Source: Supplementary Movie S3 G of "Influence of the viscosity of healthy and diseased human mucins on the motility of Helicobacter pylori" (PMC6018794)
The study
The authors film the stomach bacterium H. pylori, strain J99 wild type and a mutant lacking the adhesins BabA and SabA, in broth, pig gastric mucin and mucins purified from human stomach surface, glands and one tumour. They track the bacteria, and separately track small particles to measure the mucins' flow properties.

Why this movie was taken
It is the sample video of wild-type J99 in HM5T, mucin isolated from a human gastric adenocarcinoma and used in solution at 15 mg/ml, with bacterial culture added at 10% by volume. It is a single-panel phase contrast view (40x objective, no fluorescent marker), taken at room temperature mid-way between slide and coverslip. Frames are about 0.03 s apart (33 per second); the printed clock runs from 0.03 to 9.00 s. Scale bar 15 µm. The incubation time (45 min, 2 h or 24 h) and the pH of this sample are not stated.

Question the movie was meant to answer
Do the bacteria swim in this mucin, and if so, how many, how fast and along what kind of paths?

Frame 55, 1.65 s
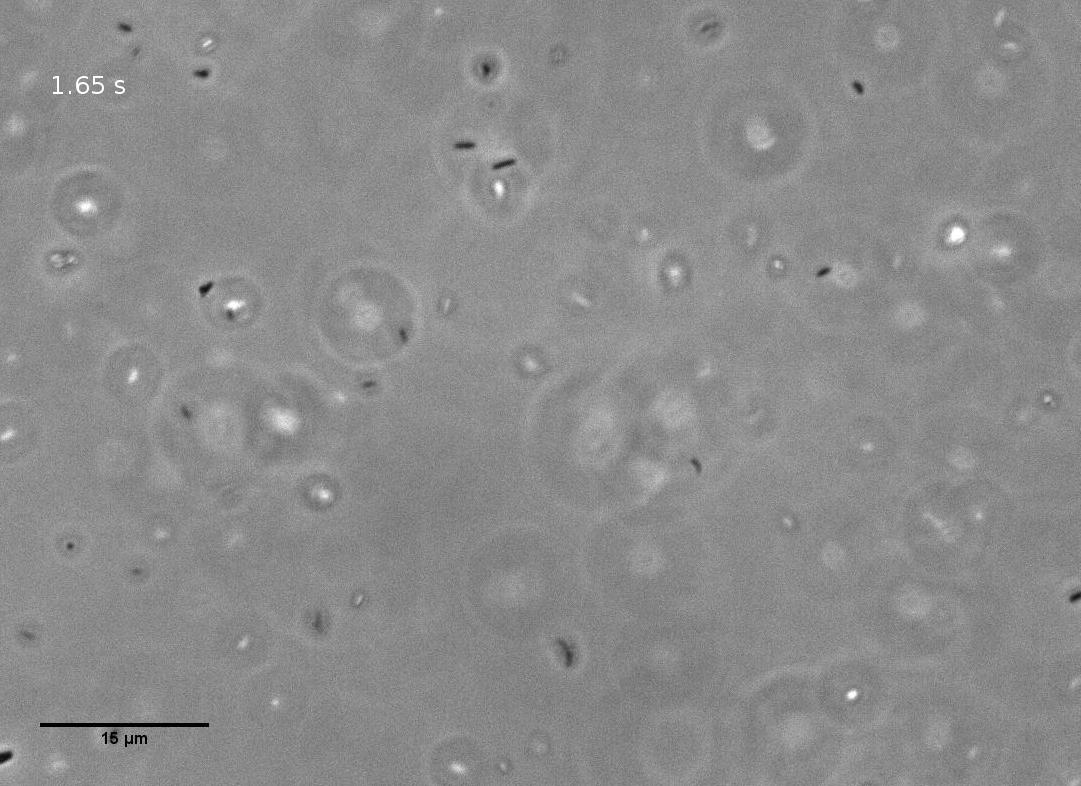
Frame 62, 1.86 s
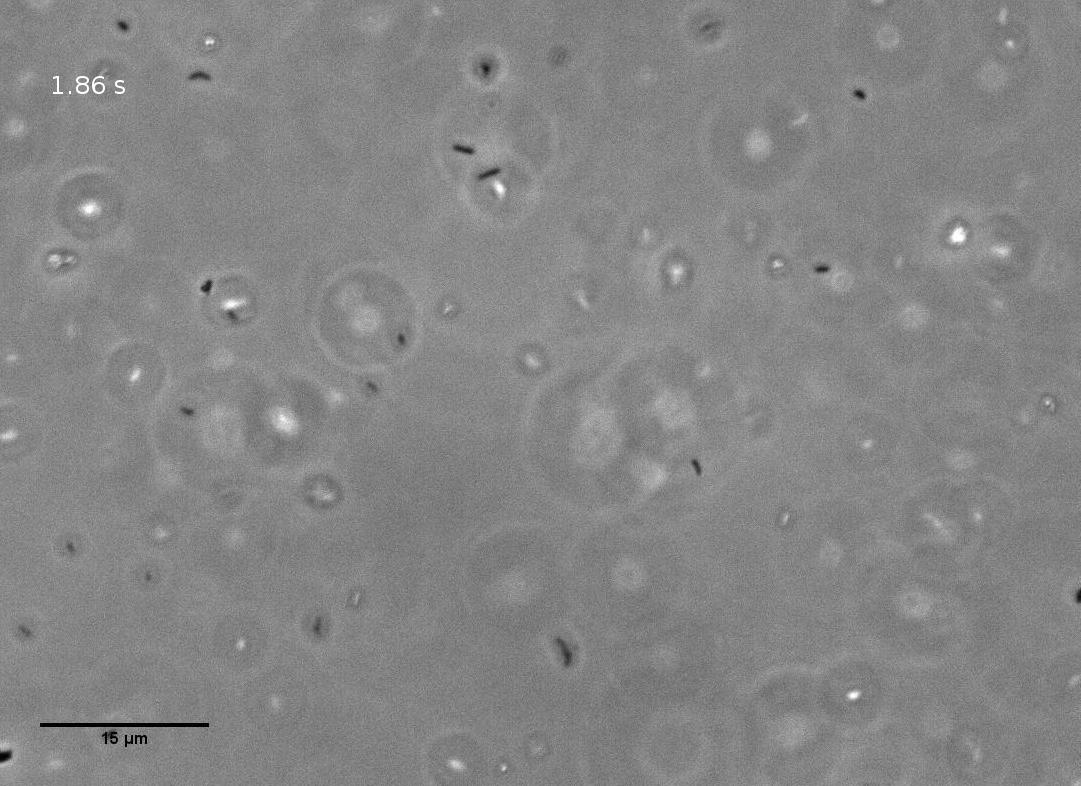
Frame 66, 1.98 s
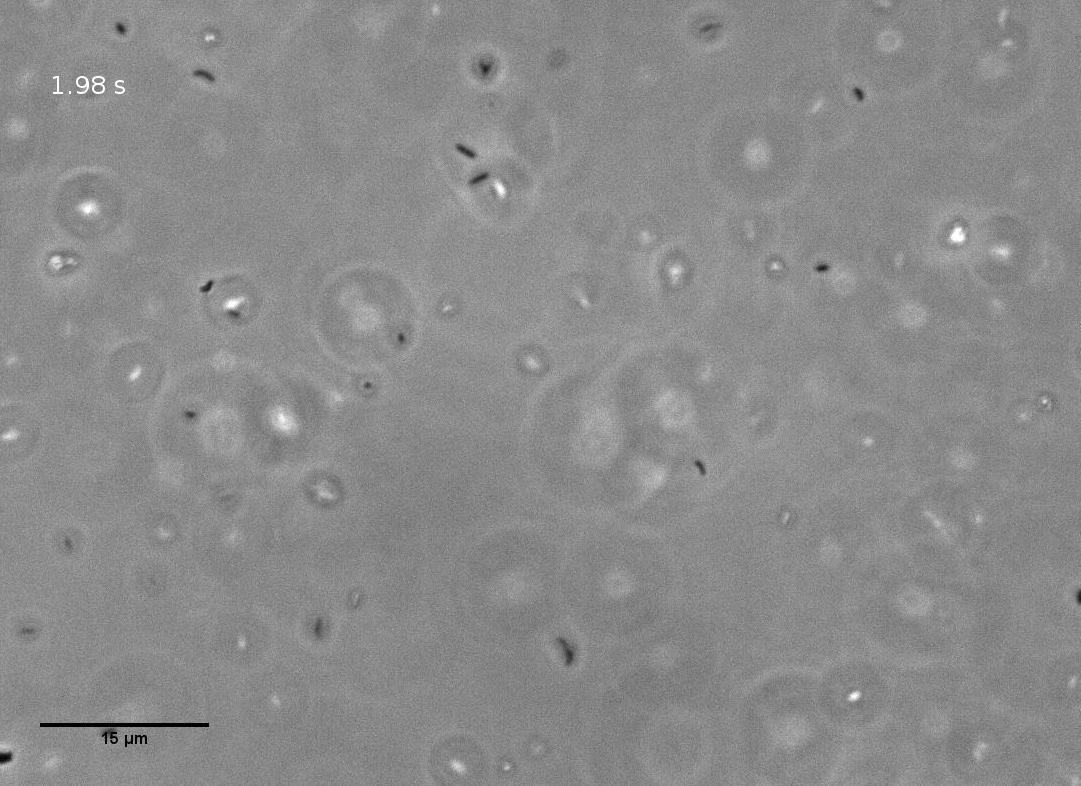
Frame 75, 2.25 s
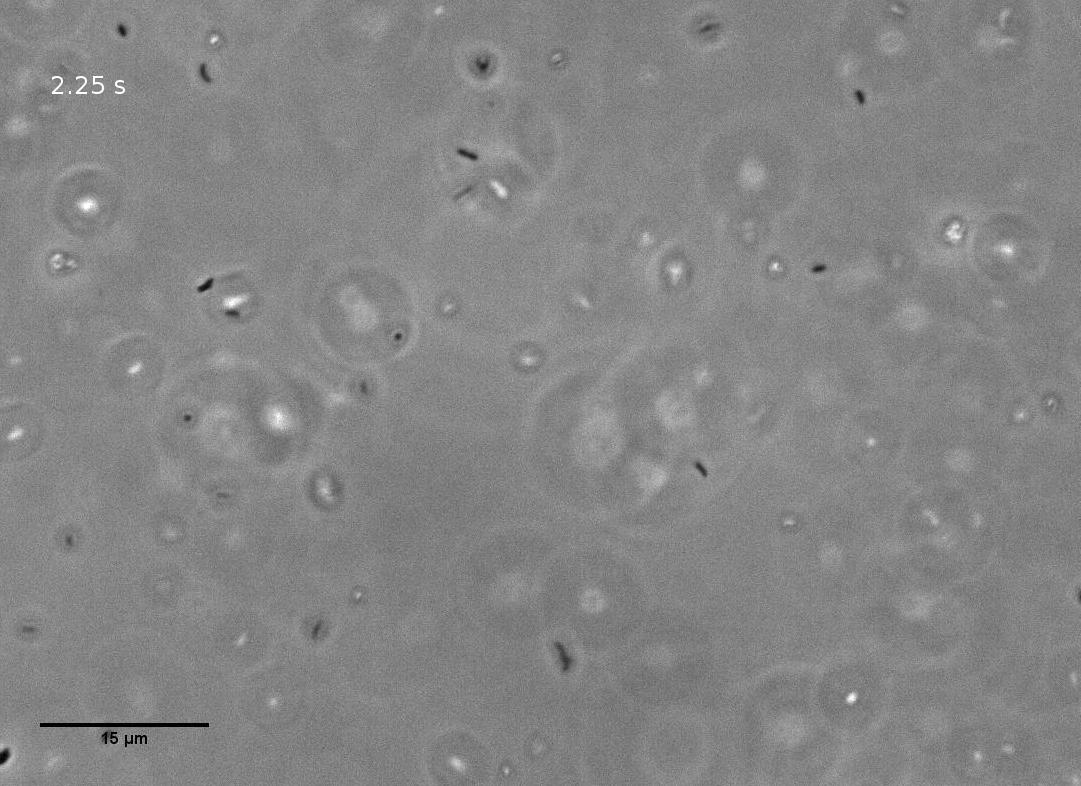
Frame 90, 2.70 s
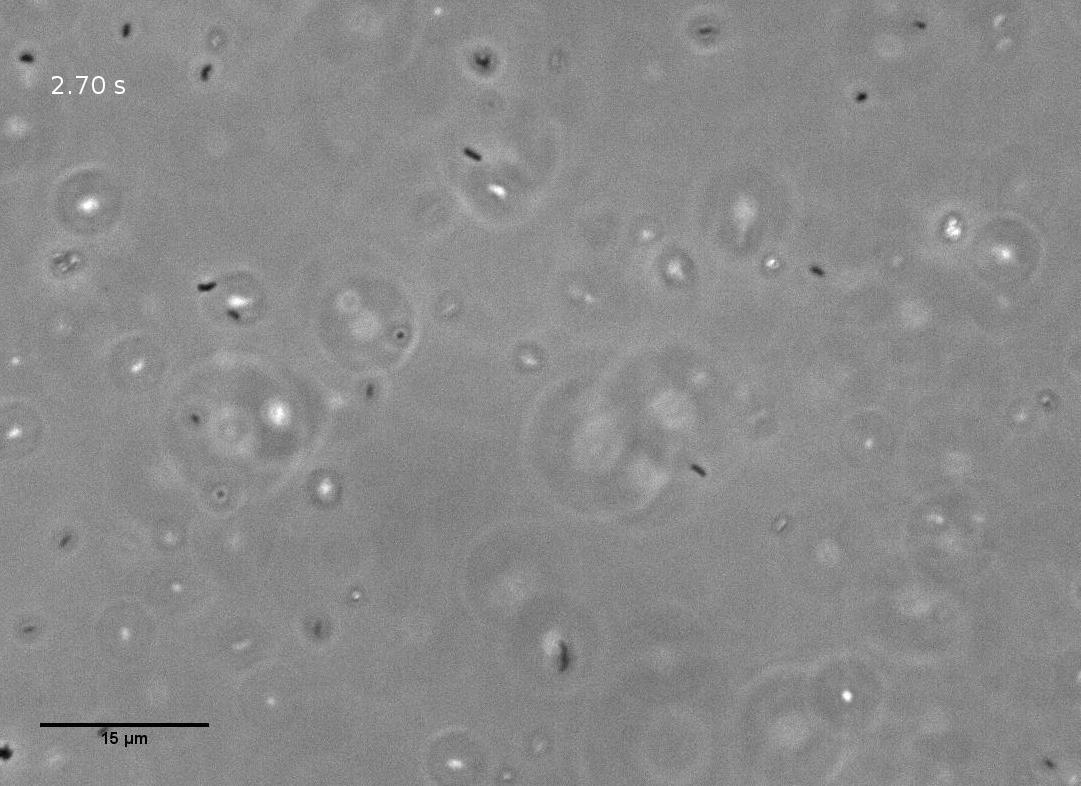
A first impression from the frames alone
Backward legs lead into a rest, not straight back into a forward run. Seen: the lower-right cell backs up about 2 µm and stops by about 1.4 s. The upper-right cell backs up twice (from about 4.6 and 6.95 s) and rests more than a second each time. The small bright cell steps back about 0.5 µm and rests about 0.4 s. Backward legs are slower than forward runs (about 4-9 against about 14 µm/s). Known: H. pylori reverses and swims slower when pulling, and its bundle can come apart between runs. Inference: the usual order may be forward, short reverse, rest, forward, with the reverse leg ending in a motor-off or unbundled state. The background describes only speeds and paths, so an ordered cycle would be extra. The sample is only three cells.

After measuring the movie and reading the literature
Stomach bacteria back up briefly, then rest
In one film of Helicobacter in tumour mucin, four of five reversals (three of four cells) were a short, slow backward move, then a stop or near-stop, then a new forward run; films in broth and pig mucin show that this is not a general rule.

What came out against the claim comes first. The test for a medium effect is not significant by cell (3 of 4 in tumour mucin against an estimated 7 of 20 in pig mucin, p=0.27; the event-level p=0.014 treats repeats in one cell as independent). The test for a motor-off or unbundled state, imaging of labelled flagella, cannot be run on this film. The body-wobble substitute was not decisive. Scoring the group's other HM5T films was not possible.

H. pylori swims with a tuft of flagella at one pole: pushing is fast, pulling slower. In this film four of five reversals, in three of four cells, have the order the first reader described. Cells run at 13.6-16.8 µm/s, back up along the same body axis for about 1-2 µm at 5-9 µm/s, become slow or still, and run again, within 17-28° of the old heading where measured. The body does not turn round.

How still they are differs. The upper-right cell's two rests, about 0.8 and 1.2 s, move no more than static cells (0.13 and 0.50 against 0.33-0.43 µm in 0.6 s), with steady length and contrast, which excludes swimming along the optical axis. The lower-right cell moved 0.47 µm in 0.36 s, and by eye stays until about frame 82. The left cell still moved at 2.7 µm/s in part of its 0.2-0.4 s pause. Counted strictly, only 2 of 5 reversals, both in one cell, end in a proven rest. The fifth reversal, in another cell, restarted almost at once.

Elsewhere the order is not general. In pig mucin 32 of 58 raw detections restart at once and 10 are scored as rest, some wrongly; one rest is clear. In wild-type broth both checked cells went straight on. The adhesin mutant gives one clear case in gland mucin (frame 241) and one in broth (frame 115, with three accepted reversals that did not rest), so neither adhesins nor tumour mucin is required.

Loss of thrust after a short pull is the likeliest cause, inferred and not tested; trapping in mucin strands remains open.

The source paper plots turn angles and percent reversal (Figs 4 and 5) but, in the parts read, no rest state. The nearest paper opened, a Helicobacter review, already describes an unbundled state between forward and reverse runs; P. putida pauses are known. What remains new is small: that the pause follows the backward leg, with its duration and restart angle, in a few cells.

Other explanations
1) Swimming along the optical axis: a 1.2 s rest at about 14 µm/s would be about 17 µm of depth; length (1.63±0.15, 1.54±0.09 µm) and contrast change little. Under 3% for the upper-right rests, about 10% for the short left-cell one.
2) Trapping or recoil in mucin strands: fits the decaying back speed. Against: cells then go forward on nearly the blocked heading. About 20-25%; not separable here.
3) Slow continued pulling or wrapped swimming: excluded for the upper-right rests by displacement, not excluded for the left cell (2.7 µm/s) and only weakly for the lower-right cell. About 10-15% for those.
4) Selection and small number: 4 of 5 is compatible with a true rate near 50%.
5) Tracking or identity error: real for the lower-right cell after f64 and for many detector hits on diffraction rings; the listed cycles were checked by eye.

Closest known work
Nearest: PMC10058440 (opened in passages), review: H. pylori runs, reverses and reorients, with 'an unbundled state of tumbling or re-orientation' between forward and reverse runs. Same: a state without propulsion tied to reversal. Left as new: that it follows the backward leg, with durations and restart angle, in a few cells.
PMC7834020 (opened in passages): pushing is faster than pulling; already covers the speed difference. No pause passage was returned.
PMC11634455 (opened in passages): near-instantaneous switching between modes; fits forward-to-back here, not the delayed restart.
PMC5711944 (opened in passages): P. putida, also with a polar tuft, pauses in all three modes and its bundle can disassemble; after pulling it pushes or wraps. Nearest mechanism, another species.
PMC9021275, PMC13188907, PMC12205082, PMC6158295: abstracts only; motor pauses in a lophotrichous model, pauses in agar, gel trapping, H. suis modes.

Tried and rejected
Raw detector counts were not used as rates: many hits are diffraction rings or neighbour swaps. Pig mucin raw tally: 58 events in 36 tracks = 32 immediate restart, 12 long back runs or lost, 10 rest, 4 lost; several rests fail by eye (identity swaps). WT broth: 16 raw hits, both 'rest' hits are ring edges. Mutant in broth: 19 hits, most on rings; of four accepted by eye, 1 rests and 3 do not. Mutant in HM3NG: f241 clear; f102 and f127 possible, f144 a long back run. Fisher test of 4/5 against an eyeballed 8/40 gave p=0.014, but events within a cell are not independent; by cell, 3/4 against an estimated 7/20, p=0.27. The medium difference came out unsupported. Wobble as a motor-off readout: median 4-5° per frame at rest, 5.5-10° in runs (26° in one), 2-6° in static dark and bright cells; not decisive.

